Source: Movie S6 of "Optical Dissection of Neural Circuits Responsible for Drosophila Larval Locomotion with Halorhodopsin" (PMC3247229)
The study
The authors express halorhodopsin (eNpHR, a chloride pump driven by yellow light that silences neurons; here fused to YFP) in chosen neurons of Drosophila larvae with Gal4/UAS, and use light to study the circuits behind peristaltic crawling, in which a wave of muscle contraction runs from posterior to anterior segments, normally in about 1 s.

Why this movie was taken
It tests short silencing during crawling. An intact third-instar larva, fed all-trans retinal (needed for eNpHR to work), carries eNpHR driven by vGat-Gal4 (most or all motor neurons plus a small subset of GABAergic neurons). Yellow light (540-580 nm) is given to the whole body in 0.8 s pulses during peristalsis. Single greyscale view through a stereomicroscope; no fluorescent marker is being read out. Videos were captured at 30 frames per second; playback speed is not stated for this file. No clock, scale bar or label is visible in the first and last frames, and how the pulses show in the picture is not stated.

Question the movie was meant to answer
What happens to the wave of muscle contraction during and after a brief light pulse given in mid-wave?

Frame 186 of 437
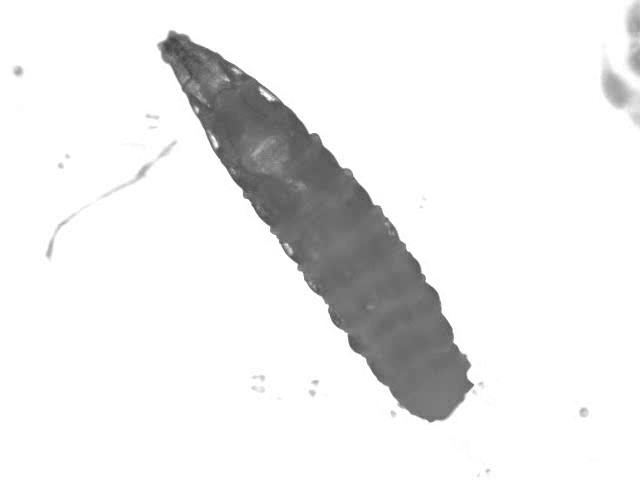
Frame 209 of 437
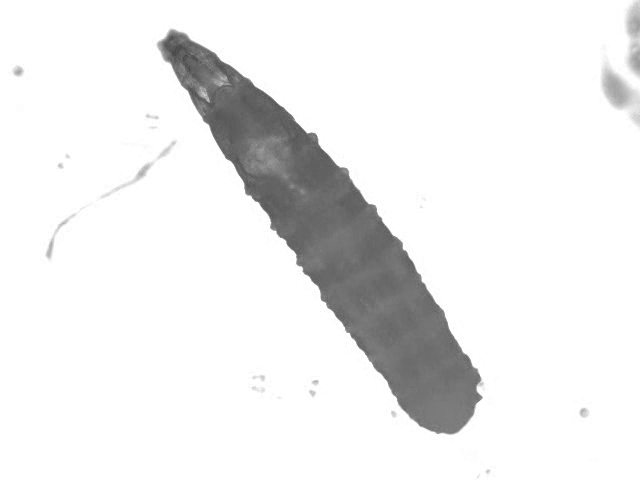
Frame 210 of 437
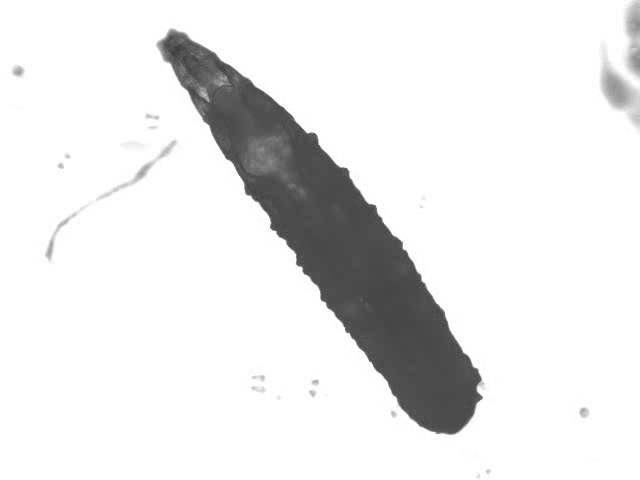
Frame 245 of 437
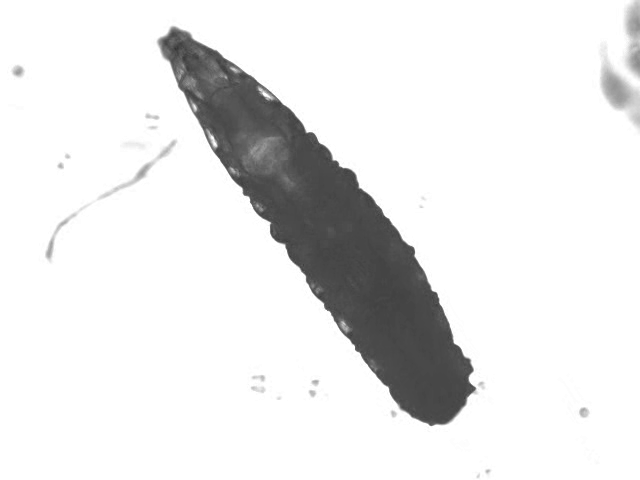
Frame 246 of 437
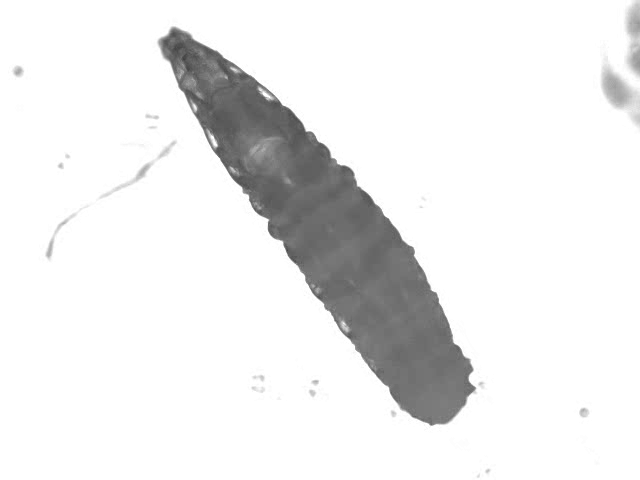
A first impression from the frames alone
Contraction reappears near where it was stopped, although the body wall was flat for about 0.4 s. Seen: in each light phase (186-209, 246-269, 319-342, 379-402) the lobes flatten to even folds. After light-off, shortening reappears at or about one segment ahead of the stopping point and then travels headward, with no clear new contraction at the tail. This holds for two posterior and two anterior stops. Established: motor neurons normally fire tail to head, and no light means no halorhodopsin pumping. Inference: the wave position is stored in something other than visible contraction, such as persistent premotor activity, stretch receptors sensing an unfinished stride, or motor neurons acting back on the circuit. A rhythm running on at normal speed, or a tail reset, fits poorly.

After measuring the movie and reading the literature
Interrupted crawling wave resumes where it stopped
When a crawling fly larva's motor neurons are briefly silenced with light the body relaxes, and in all 4 pulses of this movie the contraction wave then picked up within about one segment of its leading edge, which is the main published result of the movie's own paper.

The first reader saw that a crawling wave, wiped out by 0.8 s of light, returns near where it was stopped. That is right in 4 of 4 pulses, and it is the central result of the paper this movie comes from. What the movie cannot test is the cause: no neuron is recorded, sensory input is intact, and the driver also labels some GABAergic neurons.

The movie holds two clips joined at frame 305, each with two 24-frame pulses, so these are two waves interrupted twice. I straightened the larva, tracked the folds on both sides and followed segment-sized windows. Waves between pulses come out as clean diagonal bands, so the method finds the known case. Under light all windows return close to rest length by about 8 frames and stay flat for about half a second. After light-off, the first strong shortening came 9-11 frames later, 0, 1, 0 and 0 windows ahead of the leading edge. Measured from the shortest window instead, the two front stops restart two ahead. A hidden rhythm would have moved four to five.

Some measurements go against a clean restart. In both rear stops the tail slid back under light and advanced again, and a window that had already contracted shortened again. The tail cap shortened slowly by 5-10% after all four pulses. It did not clearly precede the restart, so a strong tail reset is excluded but a weak tail contribution is not. Single-edge traces also show small early dips far forward, which may be tone, mild rebound or noise.

Other movies agree. A laser at the front (S7) stops the wave, which resumes later; a laser behind the front (S9) does not stop it; a laser at rest (S8) starts no wave. With OK6 (S1) the whole body contracts at light-off, unlike the local restart here.

The text reports the restart, citing Movie S6, in 85.2% of 27 pulses. Fig 6A shows paired pulses, 6B segment lengths and 6C pulse durations of 1-20 s, the test the reader proposed. The Discussion proposes a phase memory, gate-keeping interneurons and motor neurons acting back on the circuit, and argues against sensory feedback. A later paper reports a related pause, with restart in 4 of 25 trials, using GDL interneurons.

Seen: stop, relaxation, local restart. Inferred: a central memory, and which cells hold it. The finding is real and already published by the authors; only the repeated stride in the two rear stops is not described in the passages I read.

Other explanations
1. Rhythm running on unseen at normal speed. At the measured 3.6-4.7 windows/s, about 1.1 s predicts 4-5 windows; 0-1 from the leading edge, at most 2 from the shortest window. About 3%. The speed is post-restart; no uninterrupted wave is available in S6.
2. Reset from the tail. Strong form: -152 window pooled stays at least 0.97 in 4/4. Weak form: 5-10% tail-cap shortening in 4/4, which could be tone or towing by segments ahead. About 5%.
3. Rebound alone. Would contract all segments, as in OK6 (S1; Fig 3). Here the strong contraction is local, and S8 shows no wave. A mild rebound is compatible with the small early forward dips. About 6% as sole cause.
4. Sensory memory: stretch or ground position marks the unfinished stride. Not excluded here: in pulses 2 and 4 the tail kept its place (within 3 px). Paper judges it unlikely since waves persist without feedback. About 15%.
5. Incomplete silencing: weak motor firing keeps position. Voltage unmeasured. About 15%, overlapping the main model.
6. Tracking or brightness artefact. Bands appear on both edges and in raw frames. About 1%.

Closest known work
Nearest: PMC3247229 (opened): same movie, same observation, same inference and controls. Left as new: only pixel detail, namely the tail slide-back and repeated contraction in the 2 rear stops.
PMC4829418 (opened by word search): local activation of inhibitory GDL neurons at the wave front stops the wave (18/25), which sometimes resumes at the lit segments (4/25). Same pause and restart; different neurons, lower rate.
PMC3616270 (word search): wave model; no passage on motor neuron silencing returned.
PMC6572865 (word search, a check, no match) and PMC10409504 (word search, a check, methods and references only): nothing on this restart.
PMC4637366 (listing only): fictive waves in isolated CNS.

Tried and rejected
Single-edge tracking gave false short windows in landmark-poor places and disagreed with pooled data, so pooled edges are used and the disagreements reported. Peak-velocity slopes before pulses 1 and 3 and after pulse 2 were corrupted by the head or splice and not used. Motion-onset thresholds fired at the light-off brightness step. My earlier idea that restart jumps further for front stops (0 vs +2) was dropped: measured from the leading edge the offsets are 0, +1, 0, 0. S7 and S1 were decoded every second frame.

